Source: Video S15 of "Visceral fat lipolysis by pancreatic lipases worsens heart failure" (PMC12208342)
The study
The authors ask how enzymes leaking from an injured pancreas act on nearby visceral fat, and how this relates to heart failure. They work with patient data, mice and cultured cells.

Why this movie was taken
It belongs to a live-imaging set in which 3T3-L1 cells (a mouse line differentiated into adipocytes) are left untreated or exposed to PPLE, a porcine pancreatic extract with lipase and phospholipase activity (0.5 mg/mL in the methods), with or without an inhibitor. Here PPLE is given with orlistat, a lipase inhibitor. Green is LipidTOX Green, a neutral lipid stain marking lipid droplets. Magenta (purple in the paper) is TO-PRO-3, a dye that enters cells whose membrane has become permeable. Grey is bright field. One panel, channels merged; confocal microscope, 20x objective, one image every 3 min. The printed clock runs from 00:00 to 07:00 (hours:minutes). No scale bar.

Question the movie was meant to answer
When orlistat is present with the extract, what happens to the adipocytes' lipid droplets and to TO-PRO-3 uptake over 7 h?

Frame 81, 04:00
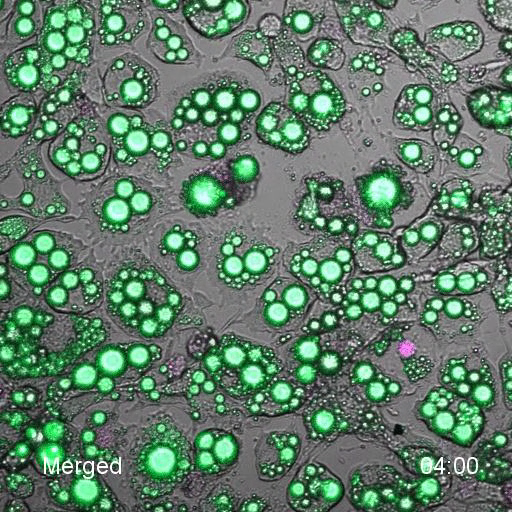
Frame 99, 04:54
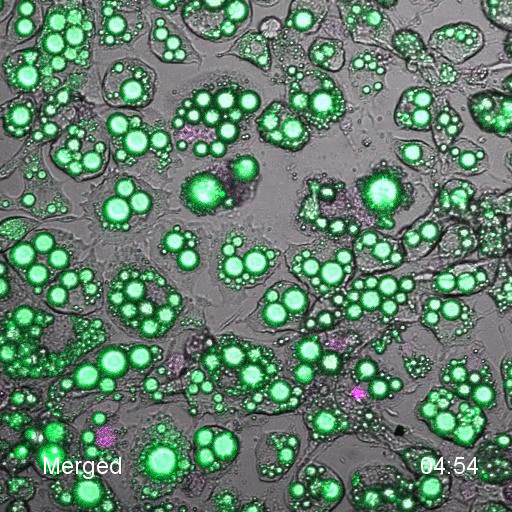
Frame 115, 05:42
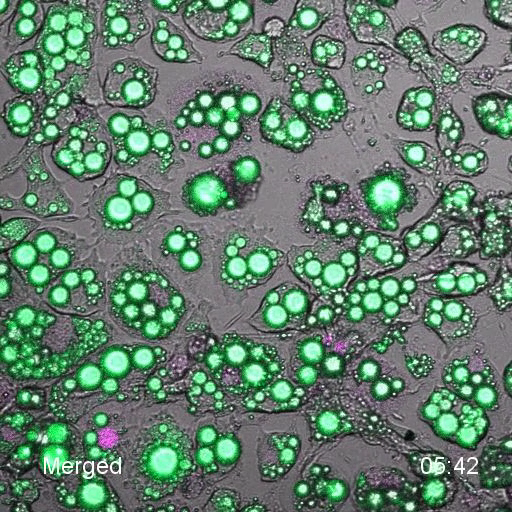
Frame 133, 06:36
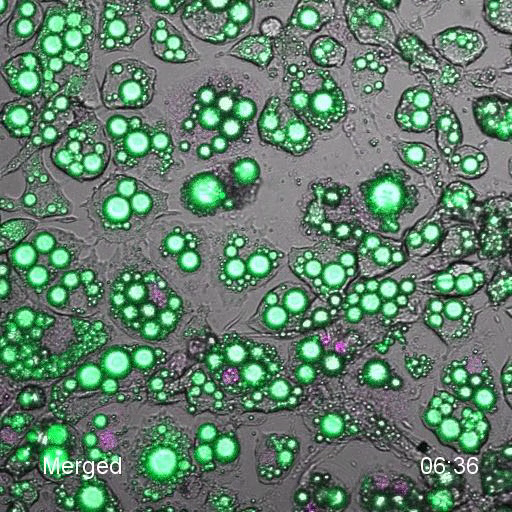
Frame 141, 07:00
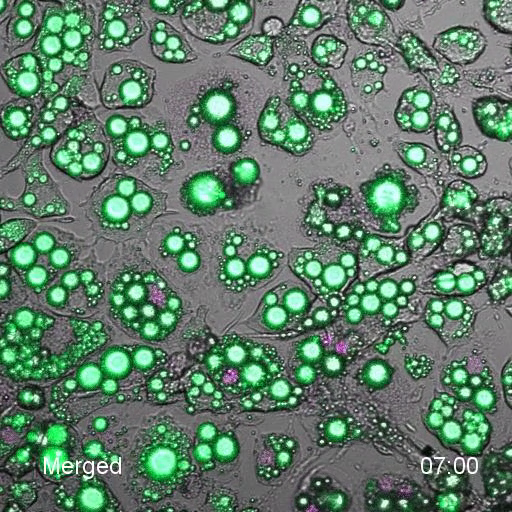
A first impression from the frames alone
A dead adipocyte's droplets are drawn into a tight rosette just before they fuse in a cascade. Seen: after its nucleus disperses, this permeable cell fuses only two pairs between about 06:03 and 06:33. Its elongated droplet group becomes a compact rosette by 06:36 and collapses into two large droplets and a few small ones by 06:48. The notes explain the long lag and fast finish by slow loss of perilipin or phospholipid from the droplet coats. The compaction suggests a second, mechanical step: the remaining cytoskeleton or cell ghost may contract or lose its spacing role, forcing weakened droplets into contact. Each fusion also moves the neighbours, so one could trigger the next. The first dead adipocyte also looks more collapsed when its droplets merge at 00:42-00:48. That coat loss and compaction are both needed is inference.

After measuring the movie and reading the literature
Fat droplets merge first, then dead cell compacts
In one dead fat cell treated with pancreatic extract plus a lipase blocker, oil droplets merge in six steps over the last hour; the tight 'rosette' appears in the same frame as one merger and looks like its result, although the group had slowly tightened up to an hour and a half earlier.

The idea that a dying adipocyte squeezes its droplets together just before they merge was tested and is not supported at 3-min resolution. Tests of cause (blocking contraction, imaging the coat or cytoskeleton, z-stacks) cannot be run on these movies.

The mergers are real. In the dead adipocyte above the centre I read six fusion steps between 06:03 and 07:00. Product sizes roughly match the summed parents, though core volumes scatter, and the field is steady. Lipolysis or focus alone is an unlikely explanation.

In 0 of 5 fusion steps that could be measured did the fusing droplets approach by more than 1 px just beforehand. Only two of these steps have a long quiet interval. The pair that merges at 06:33 sits 18.8 to 19.0 px apart for the preceding 27 min. In its merger frame a neighbour jumps 7 px inward and the rosette appears. The rosette is therefore best read as a product of that merger.

Evidence on the other side is real. From 04:21 to 06:00 the group shrank by 13% in hull area and 6% in spread, mainly as TO-PRO-3 entered, and 5 of 7 neighbouring pairs closed by more than 1 px. This settling may help contact. It does not set the timing of the run: one pair needed no net closure, and another closed about half an hour before it fused.

Other cells are few. In the first dead cell neighbouring droplets keep their spacing until they merge, while one distant pair closes by 4 px. In one cell given extract alone, neighbours keep within about 1 px and one wider pair closes by 3 px before all collapse within about 9 min. With phospholipase A2, a compact cluster in a permeable cell stayed unfused for nearly 4 h; of five such cells viewed, none fused before frame 170 and one did afterwards, as red background rose. Packing plus permeability was thus not enough in that cell. A change in the droplet coat is inferred, not seen.

The paper shows this experiment in Figure 6 and related ones in Figure 7, and neither figure nor searched text or supplements describes these mergers. Its droplet-loss measure is a count, so mergers could register as loss (inference). The nearest paper opened finds fusion, not contact, rate-limiting in artificial droplets; fusion in living 3T3-L1 cells is known (abstract only). What remains is one instance, in one main cell, of ordinary coalescence with the order of events corrected. Whether one fusion triggers the next is untested.

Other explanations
(1) Contraction or cytoskeletal collapse forces contact just before the cascade, the reader's idea: about 10%. For: slow tightening (13% hull, 6% Rg); small inward drifts in S13 and the first dead cell. Against: static layout 06:03-06:30; e-f did not approach; one compact S16 cluster did not fuse. Blocking tests cannot be run here.
(2) Early settling on permeabilisation is permissive, coat loss triggers later: about 30% as a contributor, compatible with the best explanation. For: 5 of 7 pairs closed 1.3-3.9 px before 06:03. Against: e-f needed no net closure; f-g closed by frames 122-126 but fused at 136.
(3) Focus or projection mimics fusion: about 3%. For: i and f are out of plane; summed core volumes scatter. Against: lasting larger products, no field jump at 122-141.
(4) Lipolysis of small droplets: about 3%. Orlistat present; products grow roughly as predicted.
(5) Perilipin-1 or phospholipid loss alone is enough: not excluded. Blots show perilipin-1 leaving the pellet with PPLE and HbPLA2, yet 0 of 5 S16 cells fused before frame 170; dose, cells and imaging differ. Another PPLE activity is only a guess.

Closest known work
Nearest opened: PMC12692553 (passages), protein-free artificial lipid droplets: flocculation is rapid and monolayer fusion is the rate-limiting barrier, set by phospholipid composition. Same: contact first, fusion later. Differs: submicron, no cells or enzymes. Left as new: only the instance, a lagged run of fusions in a dead adipocyte under extract plus orlistat. PMC12208342 (source, passages and Figs 6-7 opened): same cells; LD loss and perilipin-1 release, not fusion. Abstract only: PMC5407891, real-time droplet fusion in living 3T3-L1; PMC10866454, phosphatidylcholine prevents LD coalescence; PMC3938729, perilipin-vimentin cortex; PMC4755750, CIDEA-driven fusion. Searches for chain coalescence returned emulsion work but no dead-adipocyte case.

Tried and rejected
Field drift, splice or focus jump at the cascade: not found. Approach just before fusion: not found in 5 measured steps, while the same tracking detects the early closures and the 7 px jump. First dead cell as support for collapse before merging: neighbours flat, one non-neighbour pair closes; it was permeable from frame 1 and display and focus change at frame 7. True contact from edge profiles: rims overlap or nearly touch, but refraction prevents a verdict. S12 dead cell, frames 104-106: droplets come together but stay elongated; ambiguous. S14: blur and lipolysis prevent measurement. S16 fused pair (E-F): widened 26.7 to about 28 px, then fused between 170 and 178 as red background rose, so it is not a clean HbPLA2-only event. Corrected from my first draft: the tiny droplets b and c were not re-seeded rather than shown lost. Event clustering was not tested statistically.

